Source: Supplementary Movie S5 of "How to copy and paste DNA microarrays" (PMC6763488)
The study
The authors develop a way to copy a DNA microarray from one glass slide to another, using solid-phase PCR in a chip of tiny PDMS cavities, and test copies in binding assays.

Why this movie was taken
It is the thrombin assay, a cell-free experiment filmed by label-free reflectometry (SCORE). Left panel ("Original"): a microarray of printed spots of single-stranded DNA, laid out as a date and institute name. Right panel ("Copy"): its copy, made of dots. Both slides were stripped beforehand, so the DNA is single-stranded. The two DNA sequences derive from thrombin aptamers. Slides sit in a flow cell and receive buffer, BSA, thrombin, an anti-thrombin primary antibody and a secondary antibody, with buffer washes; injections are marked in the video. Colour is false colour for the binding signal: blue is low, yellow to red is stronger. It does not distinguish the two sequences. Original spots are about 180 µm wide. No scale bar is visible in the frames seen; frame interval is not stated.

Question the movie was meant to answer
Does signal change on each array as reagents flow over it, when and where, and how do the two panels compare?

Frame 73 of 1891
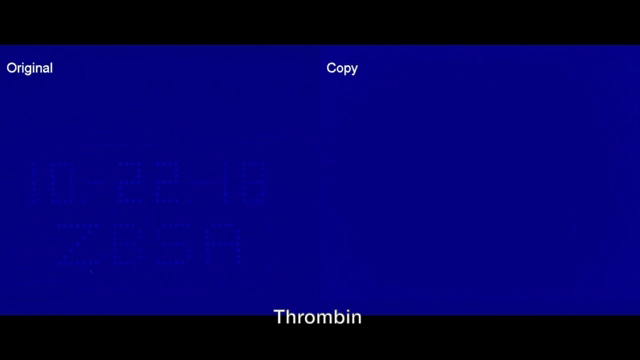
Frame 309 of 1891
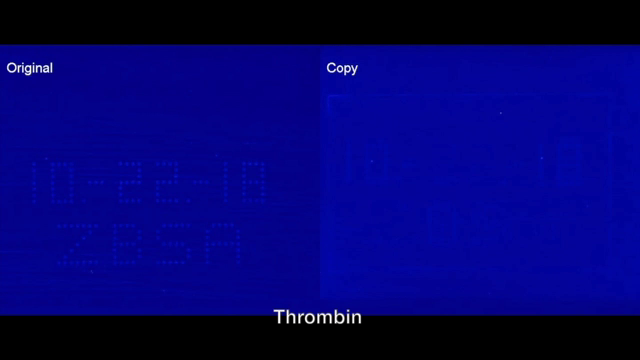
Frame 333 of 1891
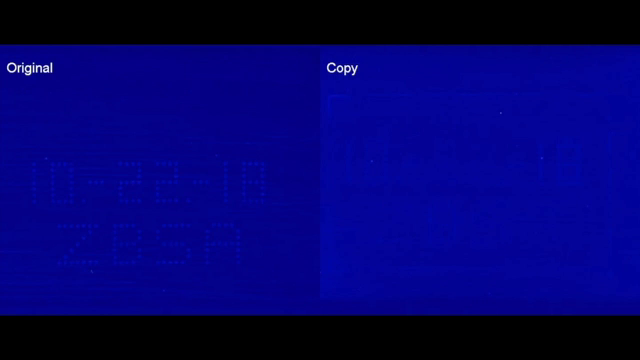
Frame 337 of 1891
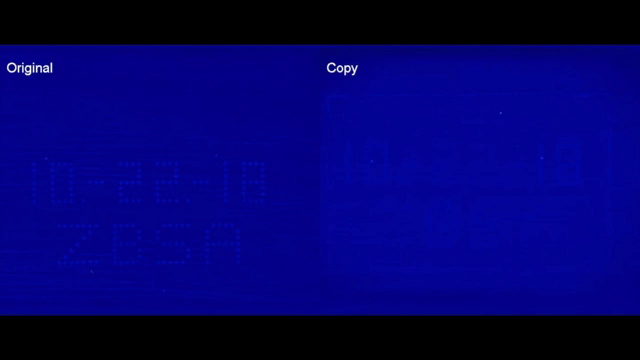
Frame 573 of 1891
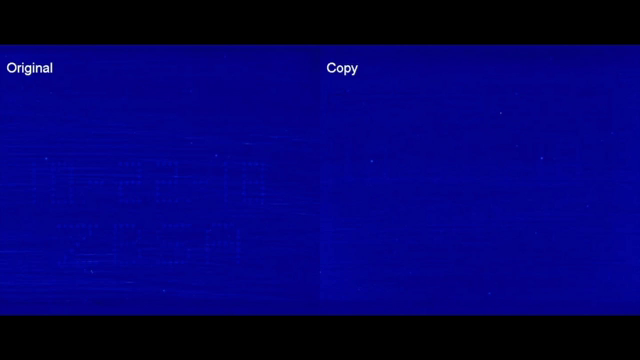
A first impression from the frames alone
The strongest copied characters change from step to step: weak thrombin responders become strong antibody responders. Seen: during thrombin '10', '18' and 'B' carry almost all of the copy's faint layer. Around frame 1025 '10', '18' and 'B' again appear first in antibody, while 'Z' is barely present. By frame 1133 'Z' is comparable to 'B', and by frames 1693-1889 'Z' is clearly stronger than 'B'. A simple difference in DNA density should scale all layers together and not reverse the order. Inference: two aptamer sequences may present thrombin differently, for example with a sparse but tightly held and well exposed thrombin layer on one. Alternatively, antibody may bind one DNA sequence directly, or weak thrombin capture there may fall below the display's sensitivity.

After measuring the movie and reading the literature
Copied DNA sequences rank differently for thrombin, antibodies
On one copied array, every character made of one DNA sequence gained more visible thrombin signal above its surroundings than every character made of the other, yet both then gained about equal primary-antibody signal; the cause is untested.

No thrombin-free run, scrambled sequence, second copied slide or raw data is available, so what follows describes one array and leaves its cause untested.

The array carries two single-stranded DNA sequences derived from thrombin aptamers. The paper's colour map puts one ('green') in 10, 18, B, S and the hyphens, the other ('magenta') in 22, Z and A. The first reader, without that map, picked out nearly the same groups.

The main observation holds in part. On the copy, all 6 green characters exceed all 4 magenta ones in thrombin contrast (24 of 24 pairs). By the end, magenta leads in 12 of those 24 pairs. Mean thrombin contrast is 6.4 for green and 2.1 for magenta; primary antibody then adds 38 to both, secondary 48 and 59. Z is under half of B in thrombin and about 1.4 times B at the end. Two details fail: Z is not behind B at frame 1025, and the two '1's stay strongest throughout.

The printed original is an internal control: antibody per thrombin is about three in all ten characters.

Several measurements limit the claim. Compression strongly shrinks weak contrast, so threefold is not a trustworthy size; yet a simulated layer proportional to antibody showed no sequence split at any of 12 compression settings. Without background subtraction, thrombin differs by only about 15%, though Z and B still reverse. Copy background rises more in thrombin than any character's mean contrast, so the primer lawn may mask thrombin on magenta dots.

A single DNA amount does not explain a changed order. Relative to dCas9 signal on the same layout, green copies show about twice the thrombin but less final signal.

I infer, at about 0.25, that copied green DNA collects extra weakly held thrombin that contributes little to the antibody layers. Slow decay of green contrast and better retention by magenta on the original favour this. Against it, copied magenta does not clearly keep thrombin better, its decay resembles background, and the original shows no split. Background competition is at least as plausible. Direct antibody binding to DNA remains open.

The paper plots only end-point averages and leaves original-copy differences open. Density-dependent thrombin affinity on aptamer spots is known, as are linker effects on arrays. What remains is a modest caution: on this copy, the sandwich end point does not rank visible thrombin contrast. Raw per-step curves and a no-thrombin run would decide why.

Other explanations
1. Background competition. Copy background rises 0.027 in thrombin, more than any character's mean contrast; a magenta dot with less reactive primer lawn could hide specific thrombin. For: unsubtracted dots differ by only about 15%. Against: Z/B reverses unsubtracted too. About 0.3; untested.
2. Antibody partly binds copied DNA without thrombin. For: copy antibody is roughly 15-30 times the pre-antibody contrast, about 7-8 on the original. Against: that copy residual is at the noise (null SD 1.4) and shrunk by compression, so the ratio is weak evidence. About 0.15; needs a thrombin-free run.
3. Display or codec. Compression shrinks weak contrast, so the size of the split may be wrong. As sole cause it fails: 0 of 12 simulated settings gave a split. The movie's true encoding and noise are unknown. About 0.1.
4. DNA amount alone. For: copied hybridisation signal falls 8.6-fold in magenta, 4.0-fold in green. Against: one density, even with saturation, should not reverse order; the sequence term survives the dCas9 proxy and position (t=13.6 thrombin, -18.4 final). About 0.05.
5. Secondary-antibody crowding. On the original the secondary/primary ratio is lower for magenta (0.35 v 0.47); on the copy it is higher (1.93 v 1.69). This shapes the final order but not the thrombin step.
6. Bulk refractive index or flow position. Position was modelled. Green kinetics differ from background, but magenta's do not, so part of the small magenta signal may be bulk. About 0.05 for the split.

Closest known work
NEAREST, opened: PMC3775802, SPR imaging of thrombin on aptamer spots. Same: surface density changes label-free thrombin affinity. Differs: one exosite-II aptamer; no antibody layers or PCR copies in the passages read.
Source PMC6763488, opened: same array, end point only.
PMC6391317, opened: HD22 binds thrombin more tightly than HD1 (97.6 v 257.8 nM). Same: two thrombin aptamers differ in affinity. Differs: in solution; the source passages read do not name its aptamers.
PMC3231252, opened: thrombin sandwich microarray with two aptamers and a spacer. Differs: fluorescence, no layer-by-layer ranking seen.
PMC4794571, opened: linker length and identity affect thrombin binding by 15-mer and 29-mer aptamers on arrays. Differs: fluorescence, no antibody layers seen.
LEFT AS NEW: only the step-dependent order on a PCR-copied array, absent on its printed original. Six searches did not find it; they were not exhaustive.

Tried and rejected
Colour scale: raw blue, green and luma keep the Z/B reversal. Codec: a first JPEG injection test showed strong loss of weak contrast and had a biased zero (-0.6 to -1.4); a full JPEG plus H.264 simulation lost contrast but made no sequence split. One combined script gave no output and was rerun in parts. DNA amount: S4 proxy registered at r=0.87 does not remove the effect. Debris: one '1b' dot lowered that character from 12.7 to 10.1 when excluded. Original baseline corrected from frames 45-80 to 1-5. Tight thrombin hold on copied magenta: not supported by copy retention.

